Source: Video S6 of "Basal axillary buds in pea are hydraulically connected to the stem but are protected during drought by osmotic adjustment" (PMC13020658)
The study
The authors grow Pisum sativum (cv. Torsdag) in a glasshouse with a 12 h light, 12 h dark cycle, either well watered or without water from day 20 to day 50 after sowing. They film node-2 axillary buds and adjoining stem with optical dendrometers, and measure water and osmotic potential in companion plants.

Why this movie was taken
It is one of the droughted replicates (D3). The view is a profile of the main stem with the node-2 bud at its side; the stipules at this node were cut off on day 14 to expose the bud. The fixed black paper strip is a reference to correct for thermal expansion of camera parts. There is no fluorescent marker; projected tissue area is used as a proxy for turgor, alongside growth. The number at top left appears to be plant age in days (17 to 53). The D3 label turns blue upon rehydration. Dendrometers recorded every 5 min; the movie's frame interval and scale are not given.

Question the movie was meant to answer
How do the dimensions of the bud and the adjacent stem change over the daily cycle, while water is withheld and after rewatering, and do the two tissues behave alike or differently?

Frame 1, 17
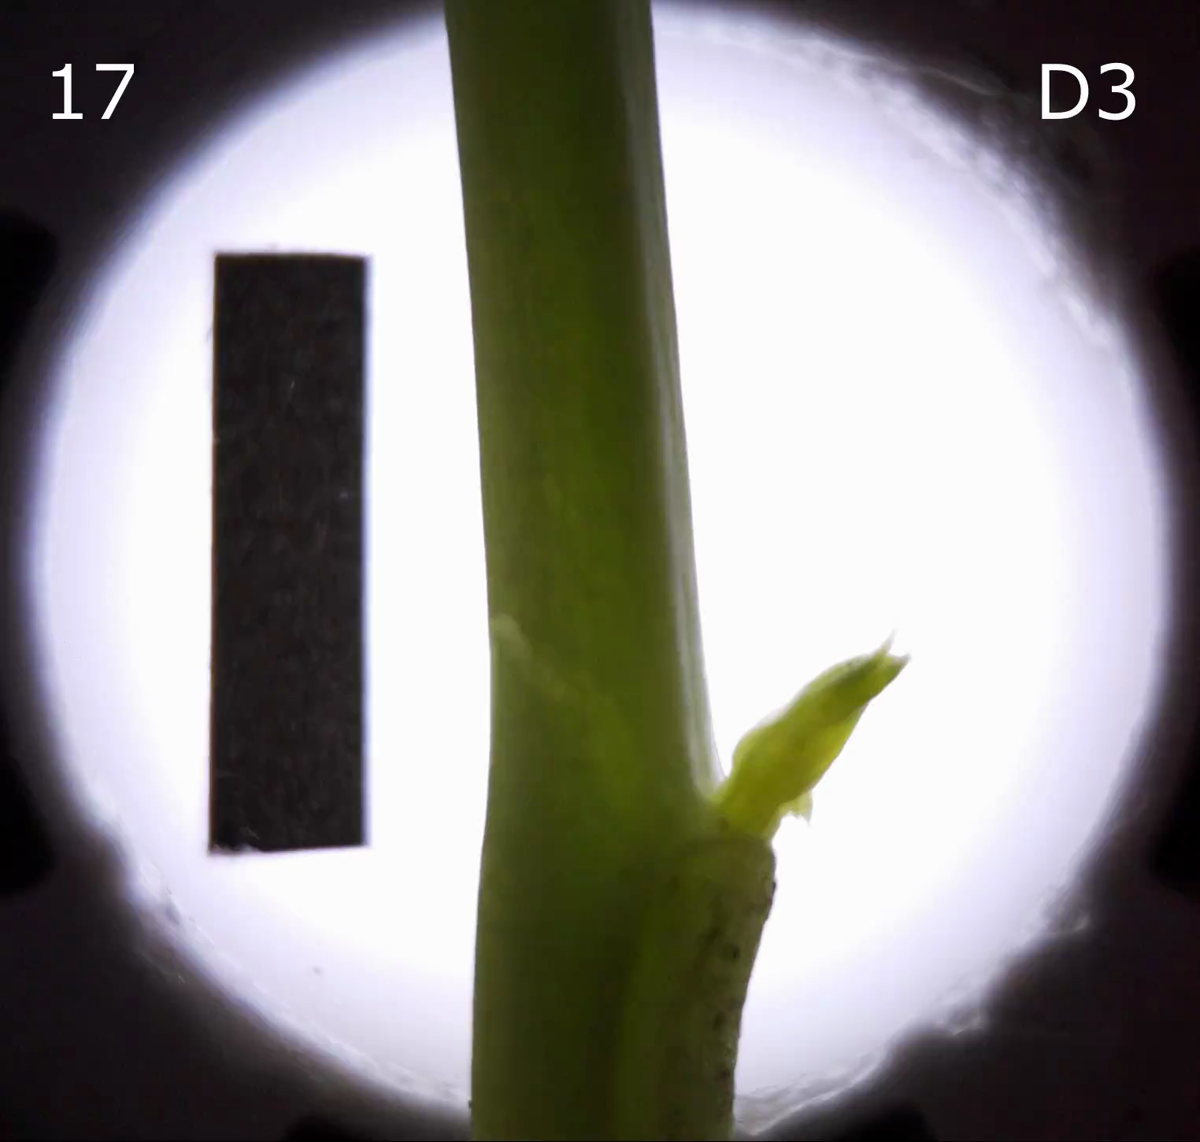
The axillary bud at node 2 of this young pea is a miniature shoot, a meristem wrapped in its own unexpanded leaves and stipules, attached to a main stem that carries the transpiration stream past it. Below the bud is the stump of the node's trimmed leaf structures, removed to expose it. Buds this low in pea usually stay dormant under apical dominance, held back by auxin moving down from the shoot tip, by strigolactone, and by competition for sugar.

Both organs hold their shape by turgor. By day, transpiration puts the xylem under tension and draws water from the living stem tissues, so stems typically shrink; at night they refill. The bud has little transpiring surface of its own, and how tightly its water is coupled to the stem's xylem is what the experiment probes. If coupling is tight, bud and stem should shrink and swell together; if the bud is hydraulically buffered, or adjusts osmotically, they should diverge.

At day 17 water has not yet been withheld. The stem is smooth-sided and firm, and the bud stands upright, plump and closed with only its leaf tips parted, so both look hydrated. Whether the bud is dormant or slowly growing, one frame cannot tell.

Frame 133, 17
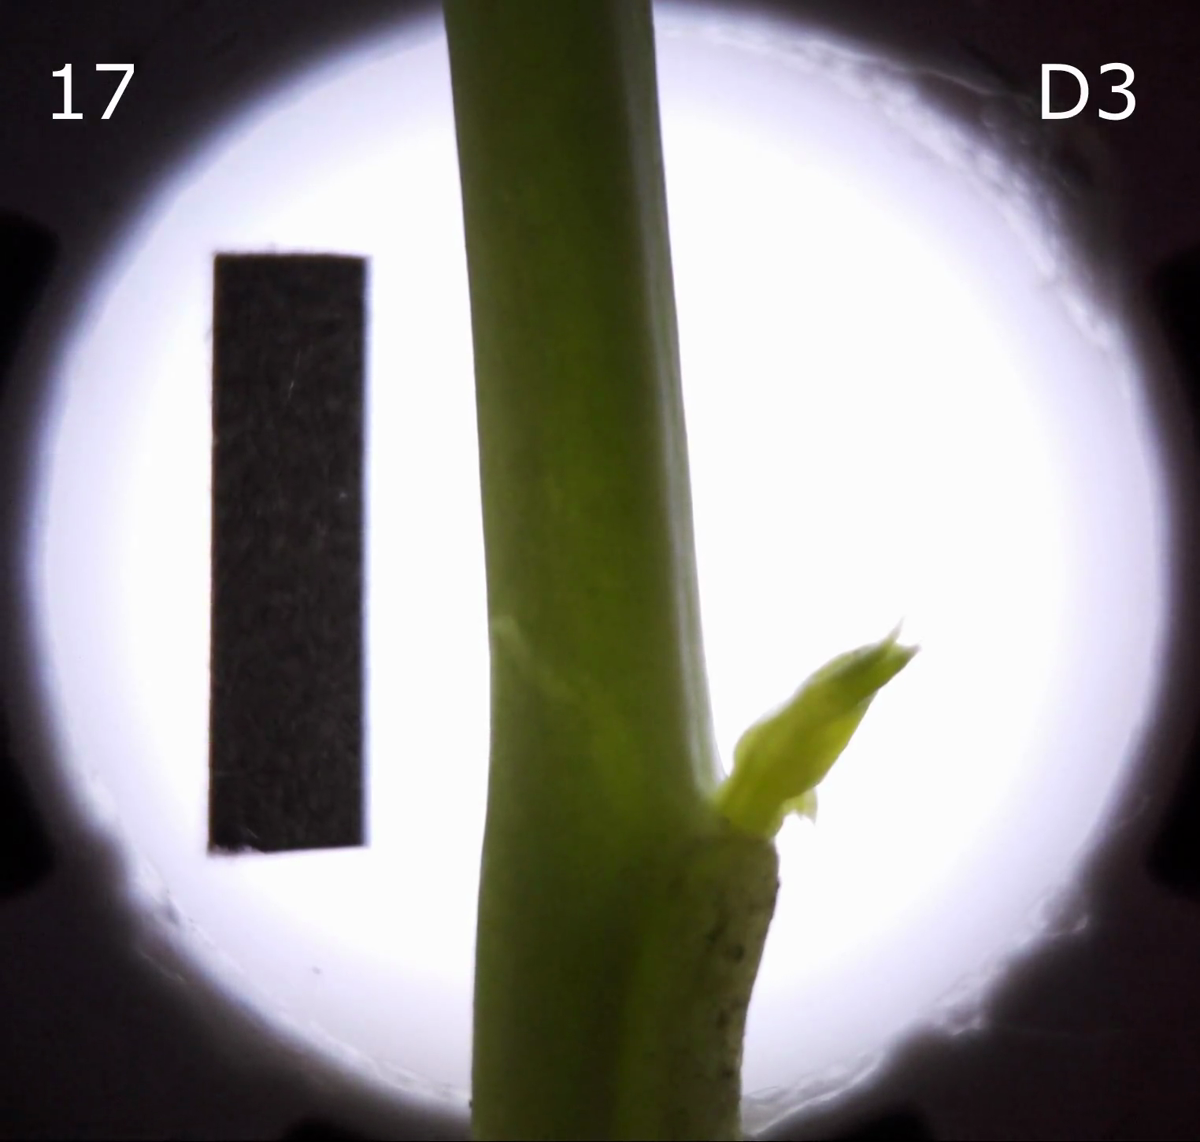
The bud is enlarging slightly while the plant is still watered. Within day 17 its leaf tips gradually reach further out and up, and the bud becomes a few percent longer, while the reference strip stays put. The trimmed stump beneath it also shifts outward a little, so part of the tip's displacement probably comes from swelling or slight tilting at the node. The main stem's outline barely changes, widening by at most a percent or two.

This favours slow growth over complete arrest: turgor would be stretching yielding walls in the bud's young leaves and short axis, with water and solutes entering to fill the added volume. Reversible rehydration would look much the same over part of a day, and only shrinkage or retention over a full light-dark cycle can separate them. The mature stem's stiffer walls should yield less to the same change in water status, so its small response does not yet show that the two tissues are hydraulically uncoupled.

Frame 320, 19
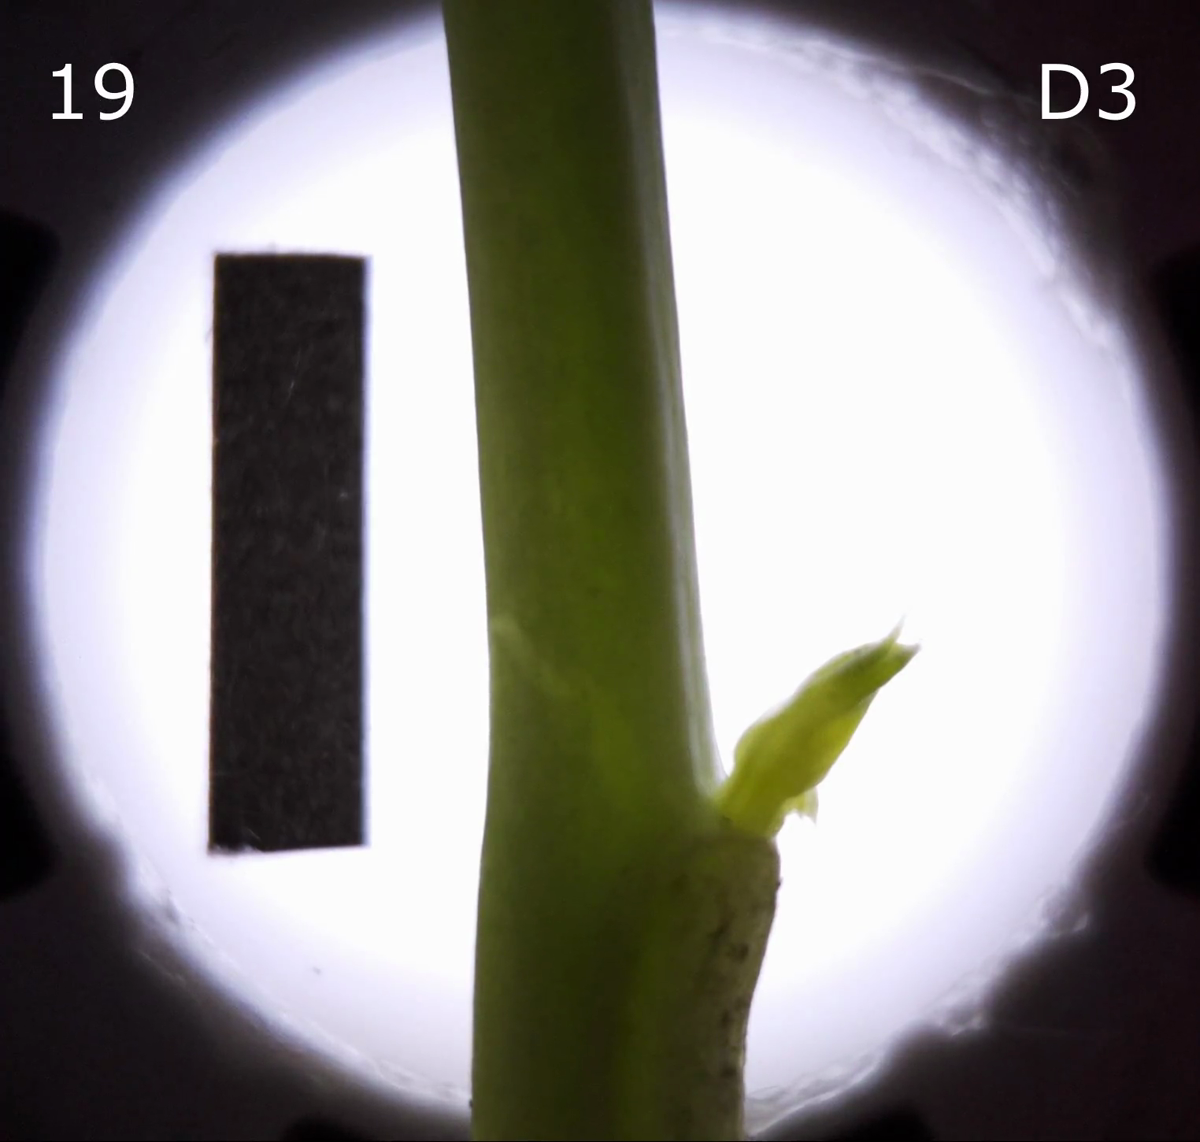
The bud has all but stopped enlarging, while the still-watered stem goes on thickening slowly. From day 17 into day 19 the bud lengthens by no more than about half a percent and its leaves stay closed; the stem gains nearly 1% in width, probably by slow radial growth. The earlier preference for slow, steady bud growth now looks too strong: the bud kept its gain through a light-dark cycle, so some of it was probably irreversible wall expansion, but near-arrest under apical dominance fits better.

The stem also shows a faint daily cycle. Through the presumably lit half of days 18 and 19 it is about 0.4-0.8% narrower than in the nights around it, while the reference strip, if anything, looks slightly wider. The bud's profile is smaller by a similar fraction, near the limit of resolution.

Transpiration probably draws a little water from living cells by day, and roots replace it at night. In other herbs, tissue width followed by optical dendrometer tracks stem water potential closely (PMC9467656). The two organs therefore may already share this small tension, although only the stem is still growing.

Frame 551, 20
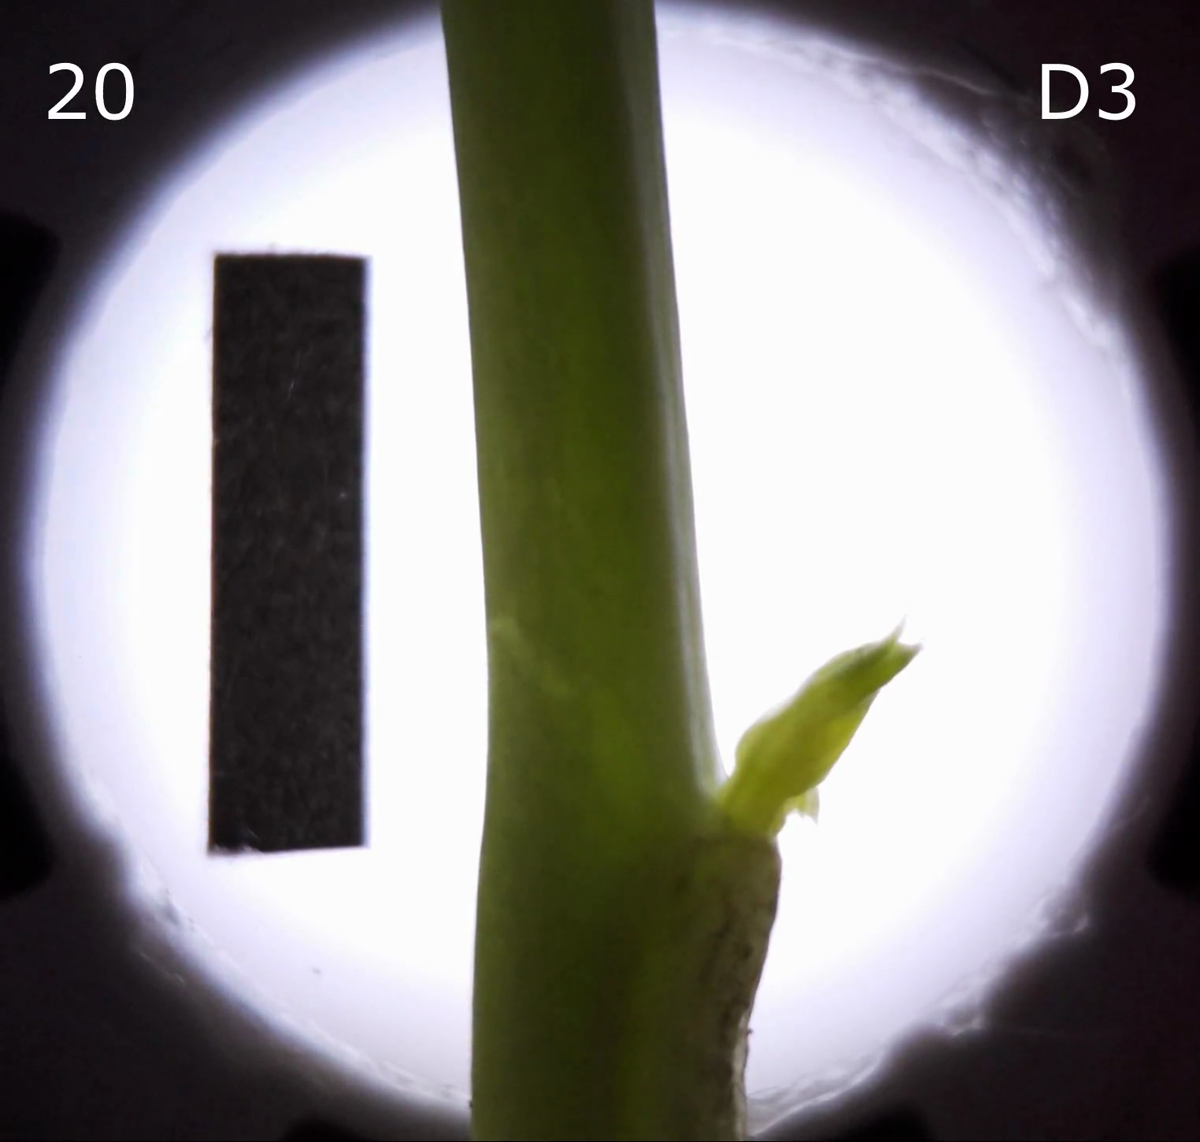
The stem keeps thickening and the bud stays arrested as the plant reaches day 20, when watering stops. From day 19 through day 20 the stem widens by about 1-1.4%, while the bud keeps its length, closed leaves and angle. The stem's living tissues are therefore turgid enough to grow, and the bud's stillness is unlikely to come from lack of water; apical dominance fits better.

Both organs give up a little water by day and regain it at night. The stem is about 0.6-0.9% narrower through the presumably lit half of day 20, and the bud's profile about 1% smaller at the same time, when the reference strip looks slightly wider rather than narrower. This is what a plant still drawing on wet soil should do: transpiration creates a modest tension that night-time uptake relieves. Withholding water will not dry the pot at once, since roots first use stored soil water.

The trimmed stump looks more creased along its length, probably because its cut, wounded tissue is drying out locally, so it should not be read as an early drought signal.

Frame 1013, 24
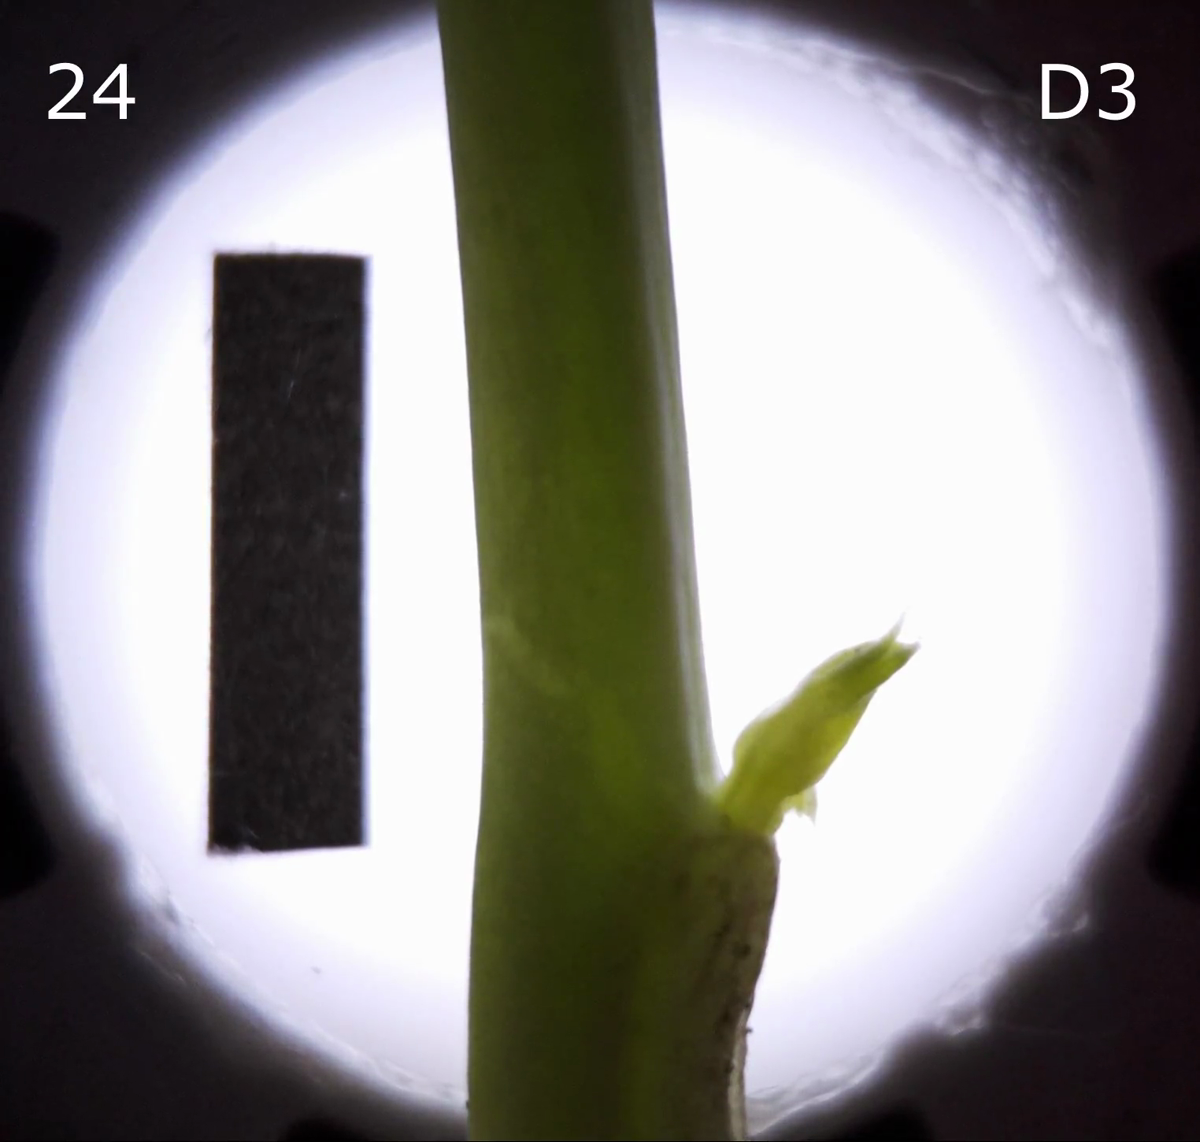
Four days after watering stopped, the stem is still growing in girth and neither organ shows a lasting loss of water. From late day 20 to day 24 the stem widens by a further 1-1.4%, and the bud keeps its length and closed leaves. On day 21 the whole stem and bud are displaced together in one abrupt step with no change in width, which is probably handling rather than growth or tilting.

Each day both organs shrink slightly and refill. The stem narrows by roughly 0.6-1% through the presumably lit half-day and is wider the next night than the night before; the bud's profile falls by about 1-1.5% in step with it and returns. Overnight recharge is therefore complete, which suggests that stored soil water still meets transpiration.

The bud's lack of growth still fits dormancy under apical dominance. It was near arrest before day 20, and the stem beside it has enough turgor to grow, so drought need not be invoked. The shared daily swing suggests that bud and stem feel the same xylem tension, although the swing is small and cannot show how freely water passes between them.

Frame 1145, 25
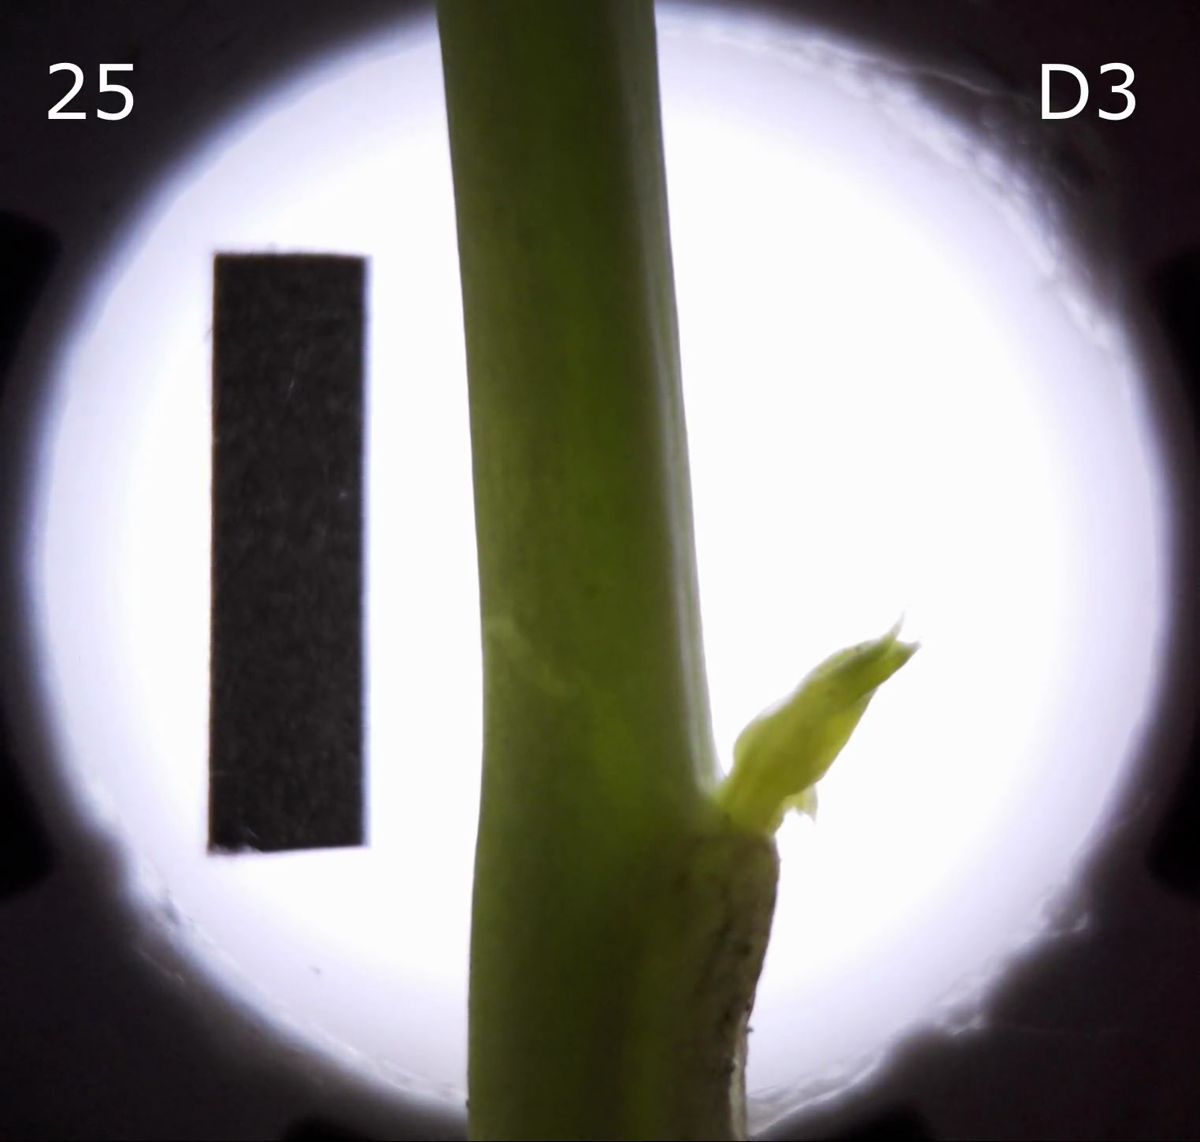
The stem continues to thicken into a fifth day without watering while the bud holds its size. From day 24 into day 25 the stem gains about another half percent, measured between nights, and the bud keeps its length, closed leaves and angle. Growth of the stem means that its night-time turgor still exceeds what its walls need to yield, so the soil is probably still supplying enough water.

Between those nights the stem narrows by about 0.6-1% through the presumably lit half of day 24, and the bud's profile shrinks by about 1% on the same schedule. Both recover. The reference strip's vertical shift is larger, but it moves everything together and does not narrow the strip, so it does not explain the cycle. Daytime transpiration probably removes this water, and lower tension at night lets it return. Some stomatal restraint could already be limiting the loss, but this view cannot show it. The bud's near-arrest persists although its water is restored each night, which again points to control from the shoot rather than to shortage.

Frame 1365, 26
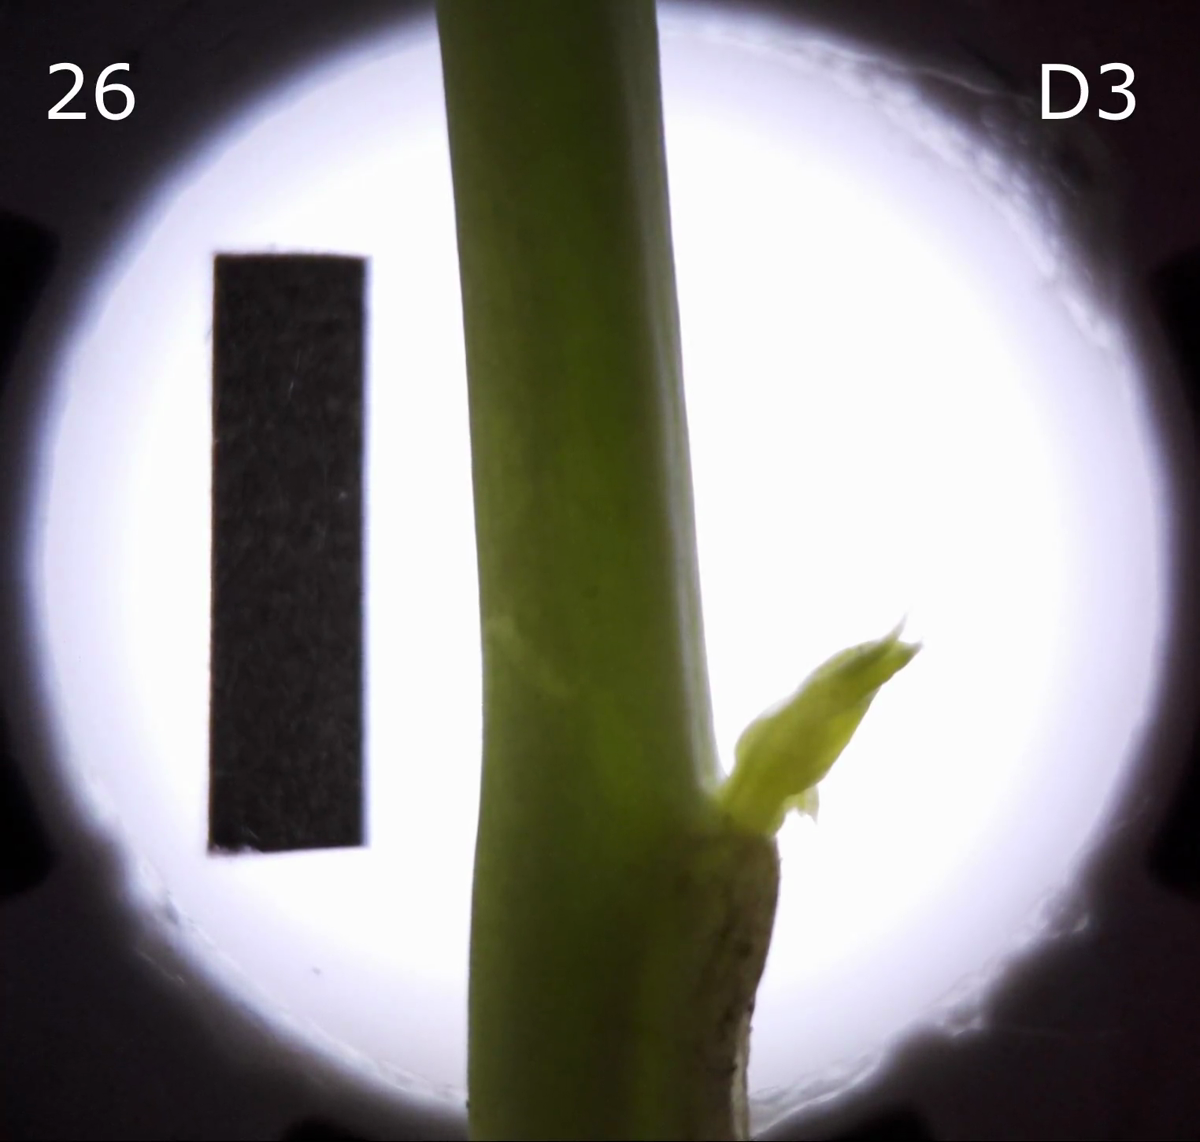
The stem keeps adding girth on the sixth day without watering, and the bud still does not grow. From day 25 into day 26 the stem widens by about 0.5-1%, mostly at its bud-side edge, while the bud keeps its length, closed leaves and angle; its tip moves outward by a similarly tiny amount, carried by the node. The widening continues the trend of the previous days, so slow radial growth explains it better than a one-off recharge.

The daily cycle continues beneath this growth. Through the presumably lit half-day the stem narrows by roughly 0.5-1% and the bud's profile shrinks by about 1%, and both recover overnight. A stem that refills completely and then grows is not yet in progressive deficit, so soil water probably still covers transpiration. The bud and stem rise and fall together, as expected if they draw on the same vascular supply, but they differ in growth: the bud is turgid and arrested, which fits apical dominance.

